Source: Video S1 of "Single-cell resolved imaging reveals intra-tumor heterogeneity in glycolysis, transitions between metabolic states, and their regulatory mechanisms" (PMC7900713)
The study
The authors use fluorescent biosensors, in culture and in mouse tumours, to follow the metabolic state of single breast cancer cells and test what regulates it.

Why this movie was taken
A steady sensor reading cannot by itself separate glucose uptake from glucose use, so the medium is switched during filming. The cells are human MCF-7 breast cancer cells, sub-confluent, stably expressing a FRET glucose biosensor based on the bacterial MglB protein. Colour shows the FRET ratio (acceptor over donor emission) on the printed bar, 0.1 (dark/blue) to 3.0 (red); a higher ratio means more intracellular glucose. Single panel, confocal microscopy. Medium is 25 mM glucose from 0 to 10 min, 0 mM from 10 to 40 min, then 25 mM again; a label at top left gives the glucose concentration. One image every 30 s; the printed clock (min:s) runs from 00:00 to 100:30. Scale bar 100 µm.

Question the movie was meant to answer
How does the sensor signal in individual cells behave when outside glucose is removed and then returned, and how does this compare between cells?

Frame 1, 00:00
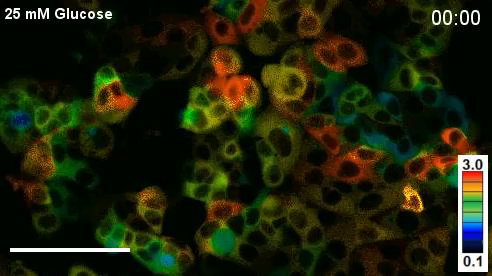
These MCF-7 cells are bathed in 25 mM glucose, and each holds its own balance between glucose entering and glucose being consumed. Glucose normally crosses the plasma membrane down its gradient through GLUT transporters, GLUT1 being prominent in many breast cancer cells, and hexokinase then phosphorylates it, trapping it for glycolysis and other pathways. The sensor reports the free glucose left between those two steps: sugar binding changes the shape of MglB and so the energy transfer between its fluorophores. It appears mostly cytosolic, filling the cytoplasm around dark nuclei.

Before any switch, the cells already differ widely. High-ratio cells, some near the top of the scale, touch intermediate and low-ratio neighbours, and similar cells often sit in small groups, perhaps because they are sisters or share local conditions. Since all are offered the same medium, the differences probably arise largely within the cells, although sensor saturation, very dim expression or poor health in a few rounded cells could distort individual readings.

A high ratio could mean fast uptake or slow use. Removing glucose should stop the supply and reverse the gradient, so the fall would reflect consumption plus any efflux through the same transporters; returning it should expose net refilling, uptake minus use.

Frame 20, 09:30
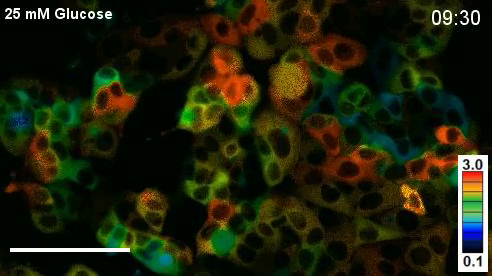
Across the 25 mM baseline, most cells hold their free glucose close to steady, so entry and consumption must be roughly balanced in each. High- and low-ratio neighbours mostly keep their rank for nearly ten minutes, which makes the differences sustained cell states rather than brief fluctuations. The level still doesn't reveal the flux: a fast-in, fast-out cell and a slow-in, slow-out cell could read alike. A few cells at the left and lower edges shift modestly, but a small change in focus or overlap between cells could explain that.

One large cell in the central cluster changes its form. Within about three minutes its side lobe is drawn in, and sensor fills the formerly dark nuclear area, leaving a rounded, evenly labelled cell. It is possibly entering mitosis, with nuclear envelope breakdown admitting the sensor, although no chromosome-shaped gap is visible, so rounding out of the optical section or injury remains possible. Its ratio stays intermediate, with no obvious jump in glucose.

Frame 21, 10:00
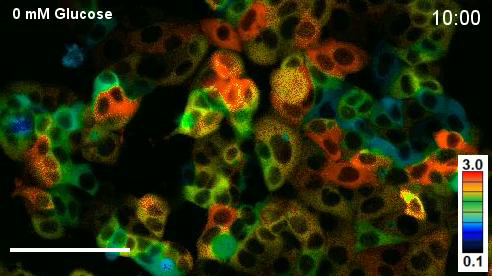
The outside supply has just been withdrawn, but the cells have not yet visibly emptied. High-ratio cells still read near the top of the scale, low-ratio neighbours stay low, and I see no common fall in the first frame labelled 0 mM. The cytosolic pool is therefore outlasting the switch, at least briefly. Residual medium may still be washing out, and in cells near sensor saturation some glucose could be lost before the ratio moves.

From here the gradient across the GLUT carriers should point outward, while hexokinase, which in most cells has a high affinity for glucose, should keep phosphorylating what remains. The coming fall should thus combine consumption with efflux.

Nearly all cells look brighter and sharper, including some barely visible before, and a loose clump appears in the upper left; a focus shift during medium exchange explains this better than a rise in glucose. The rounded central cell remains rounded, with no sign of division.

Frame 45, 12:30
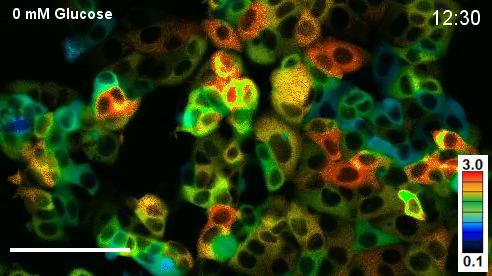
The MCF-7 cells are starting to run down their free glucose, each at its own pace. By 10:30 the ratio is slipping in the tight central cluster, and by 12:30 the fall is clear there, in the high-ratio cell tucked against the rounded one, in a paired cell nearby, along the left edge, and in the small bright cell at lower right. Other high-ratio cells, toward the upper right and just below the cluster, have barely moved, while several lower-ratio groups, including the one at right, slip a little too, so they still held some glucose to lose.

Cells that began alike are thus separating, as expected if glucose consumption, efflux through GLUTs, or both differ between them. Sensor near saturation could hide early loss in the apparent holdouts, and the fall alone cannot separate use from leak.

In the cluster, nuclear regions read higher than cytoplasm. Glucose should equilibrate quickly through nuclear pores, so clipped signal in the brightest cytoplasm is likelier than a true gradient. The rounded cell stays intermediate and undivided.

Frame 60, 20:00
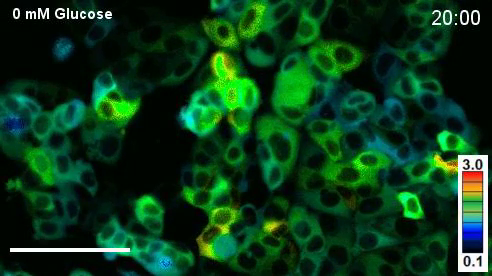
The MCF-7 cells are now emptying their free glucose as a population, with consumption and outward leak no longer offset by supply. The fall is steepest from about 12:30 to 16:30 and then slows, as expected when a shrinking pool drives less efflux and phosphorylation, though the sensor's lower range could also flatten it.

Timing still differs between cells. The left-edge cells drop by 13:30. The earlier holdouts at upper right follow by 14:30 to 16:00 and the one below the cluster later still, mostly from 16:00 to 17:30, so their resistance was a delay, perhaps from a larger starting pool, sensor saturation or slower use. The paired cell left of the cluster declines more gradually, and a few cells, including one at the right edge, remain high at 20:00. Lower-ratio cells drift down as well, and only those that began lowest stay nearly flat.

Initially high and intermediate cells therefore converge, showing that much of their baseline difference was glucose-dependent rather than a fixed sensor offset. The large rounded cell empties too, without dividing, so it still handles glucose.

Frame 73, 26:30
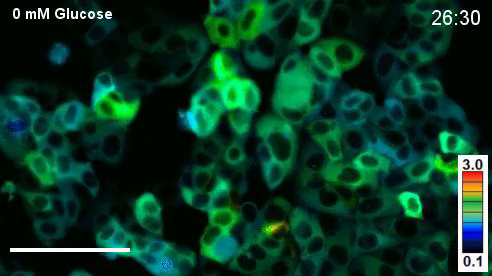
The MCF-7 cells are finishing the run-down of free glucose, and the largest remaining losses are in the slow emptiers. The central cluster, the paired cell to its left and the cells around the small rounded low-ratio cell below lose most of their residual high signal by about 23:30, then drift only slightly. The right-edge holdout falls later, mainly after 22:00. One small cell below the cluster still reads high at 26:30, so it probably clears glucose unusually slowly, though its small, bright profile could also mean an unhealthy cell or an unreliable ratio.

Lower-ratio cells keep drifting down too, so most still held some free glucose; only those that began lowest look close to a floor. The plateaus being approached are not identical. These remaining differences may be leftover glucose or cell-to-cell offsets in sensor readout; with little further decline, offset would become more plausible. The large rounded cell also falls further and stays undivided, with a faint transverse band of lower sensor signal, too weak to call a chromosome plate.

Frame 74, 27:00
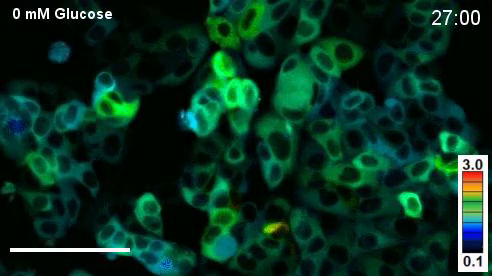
The MCF-7 cells show no clear further loss of free glucose in these 30 seconds. Neighbours keep their different ratios across the central cluster, the left-edge group and the low-ratio field to the right, as expected once the fall has slowed. Little free glucose may be left to consume or leak, or the sensor may no longer resolve what remains; one short interval can't separate these.

The small slow emptier below the cluster still reads well above its neighbours. It looks slightly lower than before, but its patchy signal makes that too small a change to count as emptying. The top cell of the cluster now shows a smoother, rounder outline, and most cells dim together without a change in ratio, so a slight focus shift explains this better than a change in the cells.

The large rounded cell remains undivided. Its faint transverse band is still there after the focus shift, so a chromosome plate that excludes the sensor stays possible.

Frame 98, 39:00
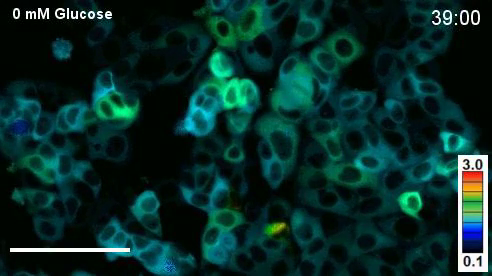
A small low-ratio MCF-7 cell divides while outside glucose is absent. The rounded, evenly filled cell below the cluster lengthens at about 34:00, becomes two-lobed by 35:00 to 36:00, and by 37:00 to 39:00 each half holds a dark-centred compartment, as expected when two daughters re-form nuclei that exclude the sensor. It must have entered mitosis before filming, since it was already round and without a visible nucleus at 00:00.

Across the field the ratio keeps creeping down, far more slowly than during the main fall. The top of the central cluster, its left-hand cells, the right-edge holdout and many low cells all slip. This probably reflects the last free glucose being phosphorylated or leaking out, though acceptor bleaching or a change in cell pH could contribute. The small slow emptier stays high, making an unreliable ratio more likely there.

The large rounded cell's band of low sensor signal sharpens by about 30:00 and turns oblique. Chromosomes aligned in a plate would exclude the sensor this way, and the cell has not yet split.

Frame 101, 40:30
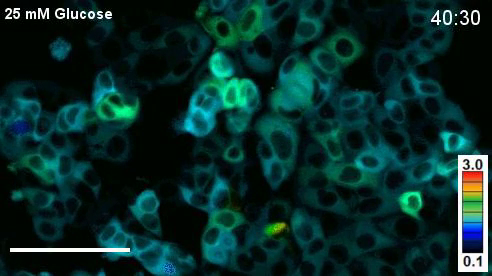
Glucose is back outside, but the MCF-7 cells have not visibly begun to refill. In this first frame labelled 25 mM, the central cluster, the paired cell to its left and the low-ratio field to the right all read essentially as they did at 39:00, and neighbours keep their rank order. The inward gradient should now be restored, so GLUT carriers ought to start importing glucose. The lack of response probably reflects incomplete medium exchange, or early entry too small for the sensor to resolve, with hexokinase phosphorylating some of what arrives.

The nearly flat last 90 seconds give each cell a usable depleted baseline. From here, a rise would report uptake minus use, and reversal of the slow decline would argue against bleaching as its main cause. The small slow emptier stays high and patchy, so it remains a poor reference. The newly divided cell below the cluster shows two low-ratio halves, each with a small dark nucleus. The large rounded cell is still undivided, and its oblique low-sensor band is as clear as at 39:00, which fits a metaphase plate without proving one.

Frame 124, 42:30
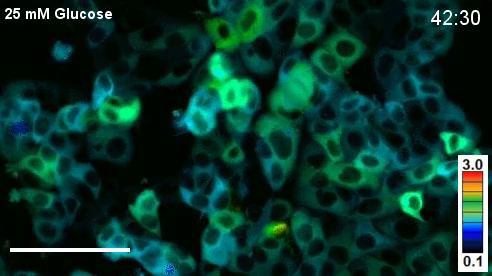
The MCF-7 cells are now refilling with free glucose, and uptake is outpacing consumption in many of them. The rise starts by 41:00, within half a minute of the last unchanged view, and continues through 42:00 and 42:30. It is clearest in the pairs above the cluster and to the upper right, the band of formerly high cells on the right, the left edge, the large rounded cell and the right-edge cells. With 25 mM outside and little free sugar inside, GLUT carriers are probably importing glucose faster than hexokinase can phosphorylate it. The first step is the largest, as expected when the pool is lowest, although a small brightness shift at the same moment makes its exact size uncertain.

The response is uneven: the left side of the cluster lags and rises only slightly, and the low-ratio cells at right and below the cluster barely change, consistent with slower entry, faster use or both. A slight focus shift would not readily explain such cell-specific rises. This reversal means bleaching cannot be the main cause of the earlier fall in the responders. The rounded cell refills while still undivided, its band still visible.

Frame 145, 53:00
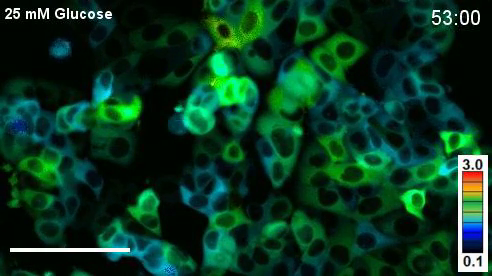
The MCF-7 cells keep accumulating free glucose, but gradually, so entry still exceeds use by a modest margin in the responders. The pair above the central cluster climbs furthest, the upper-right pair and left-edge group follow, and the lower-left cluster cell that lagged at 42:30 now rises too, so its response was slow rather than absent. Many low-ratio cells at right, and those below the cluster, still change little despite the same medium, probably because slow entry or rapid phosphorylation keeps their pool small. The two daughters of the cell that divided do not stay with them: both rise well above their mitotic-stage low.

More than ten minutes after glucose returned, the cluster remains well below its baseline. That could reflect weaker uptake, greater consumption after deprivation, or some sensor bleaching.

The small "slow emptier" loses its high signal while its neighbours gain, and a smoother, intermediate-ratio cell profile lies there by 53:00. Slow clearance cannot explain a fall during refilling; an unhealthy cell or overlying material is likelier. The large rounded cell remains undivided, with its oblique band softer but still present.

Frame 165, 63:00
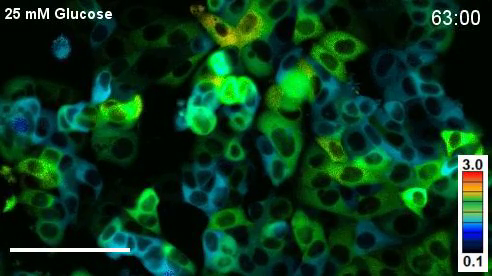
The responding MCF-7 cells are still accumulating free glucose more than 20 minutes after its return, so entry continues to exceed use by a small margin. The pair above the central cluster climbs highest, and the paired cell left of the cluster, the upper-right pair and a small cell among low-ratio neighbours on the right also rise. Most low-ratio cells on the right and below the cluster stay nearly flat, and the right side of the cluster gains little. The spread between cells is thus reopening, as expected if each settles at its own balance of GLUT entry and phosphorylation. The speckled ratio in dim, high-reading cells makes their exact levels uncertain.

The large rounded cell changes form late, mostly after 59:30: its body becomes brighter and more compact, and the band it had carried since about 26:30 disappears by 63:00. Loss of the band could mean that the plate tilted, left focus or began to separate, but no cleavage furrow is seen. Its ratio climbs across the whole interval, not just at this moment, so glucose was rising before the contraction. The dimmer, higher-ratio lobes flanking it are probably a neighbour beneath it, whose nucleus shows as the dark oval under its edge.

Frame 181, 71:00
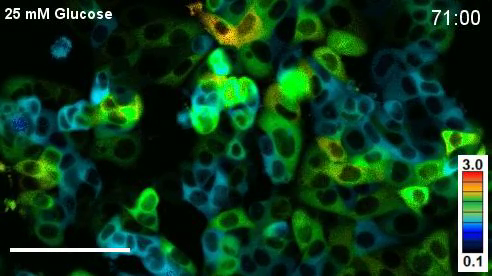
Many MCF-7 cells are still gaining free glucose about 30 minutes after its return, so entry continues to exceed use in roughly half the cell area, though by less than before. The pair above the central cluster climbs further, and the left-edge group, the right-edge cell, the cells along the right-hand band, the paired cell left of the cluster and the two daughters below the cluster all edge up. The low-ratio cells at right and below the cluster stay flat beside them, so their small pools look like a stable state rather than slow refilling.

One cell of the upper-right pair probably enters mitosis. Its dark nucleus becomes indented at about 65:00, as often happens in late prophase, then fills with sensor between 66:00 and 67:30, and by 71:00 the cell is an evenly labelled oval, while its partner keeps a dark nucleus. That fits nuclear envelope breakdown far better than a focus shift. Its ratio hardly changes, so free glucose shows no obvious jump.

The large rounded cell stays compact and undivided. The dark, thinly rimmed oval beneath it, present since the start, is more fully uncovered and is probably the nucleus of the neighbour it lies on.

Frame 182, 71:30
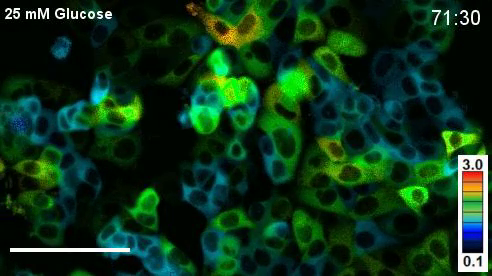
The MCF-7 cells hold their free glucose steady over these 30 seconds, which is too short to resolve the slow gain still under way in many of them. The pair above the central cluster stays high, the cells on the right and below the cluster stay low, and neighbours keep their rank, so the differences between cells persist in the same medium.

The large rounded cell looks slightly dimmer and softer-edged, with speckle along one side, but its ratio shows no clear fall. Fine detail also shifts in the cluster, where the right side reads a little higher, and in the paired cell to its left. Most cells dim together at the same moment, so a small change in focal plane is likelier than a change in glucose or relaxation of the cell. The neighbour's nucleus beneath the rounded cell stays visible. The oval upper-right cell remains evenly labelled beside its partner with a dark nucleus, which is still compatible with early mitosis, but neither of these two candidates has divided.

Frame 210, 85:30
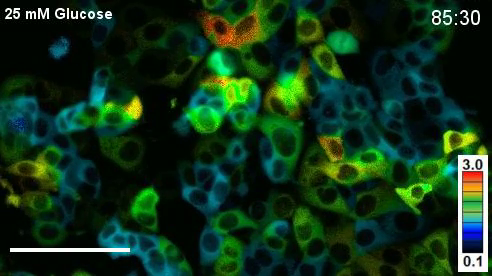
The MCF-7 population is still diverging some 45 minutes after glucose returned. About half the cell area keeps gaining, including the pair above the central cluster, which climbs steadily toward the top of the scale, the right side of the paired cell left of the cluster, the right-edge and left-edge cells, a small cell among low-ratio neighbours and the two daughters below the cluster. Entry therefore probably still exceeds phosphorylation there, although noise in dim cells could add to the climb. Low-ratio cells stay flat, and a small ring-shaped cell below the cluster sinks to join them, so not every early responder keeps its glucose.

The oval upper-right cell rounds up and shows a faint low-sensor band from about 81:00, strengthening the mitotic reading. Its ratio starts to slip at about 80:00 and drops clearly by 85:30, while its partner's rises, perhaps through reduced uptake, faster use or a pH effect on the sensor. It hasn't divided.

The bright area of the large rounded cell shrinks as the high-ratio cytoplasm of the neighbour beneath it appears around it, and its own ratio keeps rising.

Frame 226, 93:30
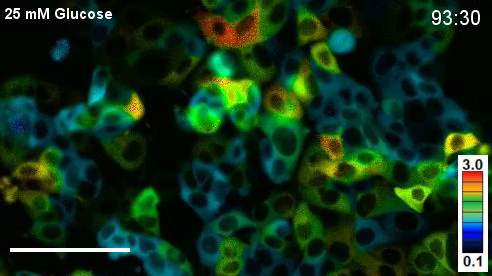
The large rounded MCF-7 cell probably divides. Its bright body narrows at the middle by 88:00 and a dark gap separates two bodies by 89:30, splitting it across the position of its earlier low-sensor band, as a furrow between separating chromosomes would. That is about 86 minutes after sensor filled its nucleus, a long mitosis. Neither body shows its own nucleus yet: the clear dark nucleus beside the lower one by 93:30, with its higher-ratio cytoplasm, probably belongs to the neighbour that has lain underneath throughout. Retraction of an overlying cell therefore remains possible.

The oval upper-right cell loses most of its ratio in this interval, while staying round, evenly labelled and undivided. It ends below its own level after 30 minutes without glucose, although its partner stays high in the same medium. The cause probably lies within the cell: less glucose entry, faster use, or a pH or other effect of mitosis on the sensor.

Gains and losses are now about equally common elsewhere. The pair above the cluster holds near the top of the scale, low-ratio cells stay flat, and a cell below the cluster that had refilled begins to fall.

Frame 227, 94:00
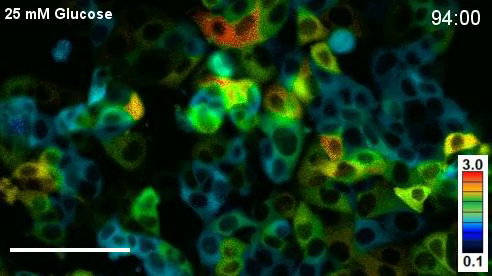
The MCF-7 cells hold their free glucose steady over these 30 seconds, with no rise or fall larger than the flicker between frames. In the left-hand group, a small high-ratio cell directly abuts lower-ratio neighbours, and all keep their rank under the same 25 mM medium. Glucose entry and use are therefore probably close to balance in each cell on this short timescale, although slow drift couldn't be seen here. The pair above the central cluster stays near the top of the scale, where saturation could hide further gain.

The two bodies from the probable division stay apart, and neither shows a nucleus of its own beside that of the neighbour beneath, so this adds nothing to separate division from retraction of an overlying cell. The round upper-right cell remains evenly labelled, low in ratio and undivided, so its earlier decline neither reverses nor clearly continues.

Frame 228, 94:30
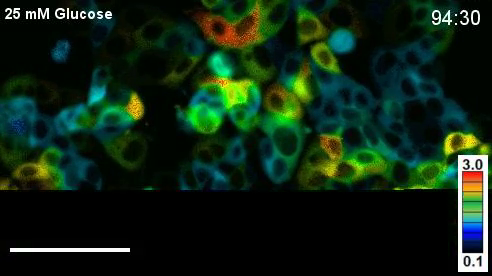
The MCF-7 cells in the part of the field that was recorded hold their free glucose steady over these 30 seconds, as expected if entry and use stay nearly matched from moment to moment. The pair above the central cluster remains near the top of the scale, the low-ratio group to the right stays low, and the small high-ratio cell of the left-hand group still abuts lower-ratio neighbours, so individual balances persist in the same 25 mM medium.

The cells in the lower third vanish together along a straight edge that cuts through cell bodies, so the scan was probably cut short; glucose loss, death or detachment would not stop at such a line. Their state is simply unknown here.

The two bodies of the probably divided cell, right of the cluster, stay separate, and the round upper-right cell stays evenly labelled, low in ratio and undivided, so neither mitotic reading gains or loses support.

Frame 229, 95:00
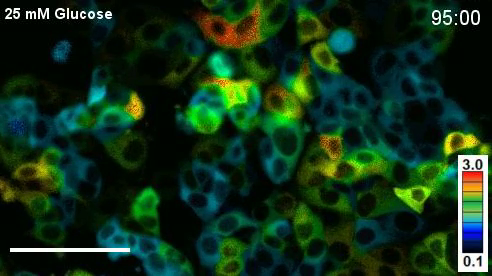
The MCF-7 cells keep their separate glucose balances, with no clear gain or loss over these 30 seconds. The cells of the lower third are recorded again, intact and attached, with sensor-filled cytoplasm around dark nuclei. This confirms that the scan at 94:30 was cut short and that these cells had not lost glucose or died.

The returned cells show the same mosaic as the rest of the field. An intermediate-ratio cell lies against a low-ratio group at lower left, and a higher-ratio triangular cell at lower right has low-ratio neighbours close by. Since all have been back in 25 mM glucose for nearly 55 minutes, slow medium exchange is an unlikely cause; each cell's own GLUT entry and phosphorylation probably set its level, though sensor offsets may contribute.

The pair above the cluster stays near the top of the scale. The round upper-right cell remains low in ratio, evenly labelled and undivided.

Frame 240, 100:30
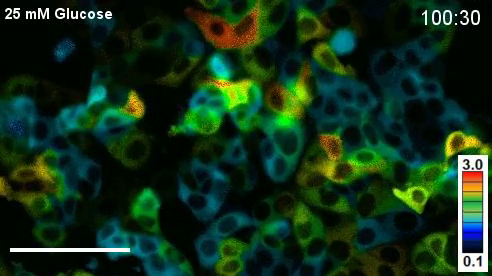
The MCF-7 cells end the movie at separate free-glucose levels an hour after glucose returned, steady in most but still diverging in others. The pair above the cluster stays near the top of the scale and the right-hand group stays low, in the same medium. The two daughters of the cell that divided below the cluster keep rising, while the cell just above them, the large cell right of them and the top cell of the cluster lose ratio. Under constant outside glucose, such falls probably mean that use has come to exceed entry in those cells, although lower expression in the section or sensor effects may contribute.

The cluster's lower-left cell changes shape, not ratio. Small lobes become clearer at its free edge around 97:00 to 98:00, then a narrow process reaches into the open space by 99:00 to 100:30. This is probably actin-driven protrusion and respreading, though blebbing or a faint neighbour coming into focus could contribute.

The round upper-right cell remains evenly labelled, low in ratio and undivided. Its partner stretches a tapered end alongside it without losing ratio.

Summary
In these MCF-7 cells, free glucose is the pool left between entry, normally through GLUT carriers, and phosphorylation by hexokinase. In 25 mM glucose (00:00 to 09:30), neighbours held very different but nearly steady sensor ratios. After withdrawal at 10:00, the ratio did not fall at once. It began slipping around 10:30, fell fastest from about 12:30 to 16:30, with some cells delayed, and slowed to a creeping tail by 39:00. High, intermediate and most low cells fell and converged, but not completely.

Glucose was back by 40:30, and refilling was visible by 41:00. It was slow and uneven: about half the cell area was still gaining between 71:00 and 85:30, while many low-ratio cells stayed flat. After that gains and losses were about equally common, and a few refilled cells fell again. One small rounded cell divided at about 34:00 to 39:00, without outside glucose; a large one probably divided at about 88:00 to 89:30; a third entered mitosis at about 67:00 and had not divided by 100:30.

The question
The signal depends on outside glucose in most cells: it falls on removal (10:00 against 26:30) and rises in many on return (40:30 against 41:00, 53:00 and 85:30). The cells differ in starting level, delay, speed of fall and extent of recovery. Initially high cells fell most and recovered most. Cells that began lower also fell, except the very lowest, but most regained little. Rank was largely kept from baseline to the end, yet about nine tenths of the sampled cell area ended below its baseline.

The movie therefore answers the descriptive question clearly, though the display gives order rather than concentration. It only partly separates uptake from use: the fall mixes consumption with efflux, and the rise is uptake minus use. Saturation, bleaching, pH and focus shifts limit comparison.

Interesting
First, recovery is incomplete and depends on the starting state. Cells below the cluster, intermediate at 00:00, remain low at 100:30, while the pair above it returns near the top. Deprivation may have raised use or reduced transport. Bleaching is a less likely main cause, since a companion movie in constant glucose shows no such population drift over 121 images, though its settings may differ. Confidence is moderate; repeat with constant-glucose and glucose-insensitive sensor controls, then block GLUTs to measure use.

Second, mitotic cells can read low. The upper-right cell falls from about 80:00, after its nucleus fills with sensor, to below its own zero-glucose level. The small rounded cell was low before dividing, and its daughters end above its baseline. In the companion constant-glucose movie an MCF-7 cell also drops as it rounds up and regains ratio after dividing. The large rounded cell does not follow this pattern. Lactate efflux falls in mitotic leukaemia cells [PMC7536222], so faster use is not assured; lower uptake or a pH effect on the sensor is possible. Confidence is moderate for the fall, low for its cause; add chromatin and pH sensors.

Third, mitosis meets starvation here. Leukaemia cells without glucose entered but could not complete mitosis [PMC7536222]; the small cell finished after about 25 minutes of withdrawal, perhaps on remaining fuel, while the large one took about 86 minutes across the switch. Time many mitoses with and without glucose.

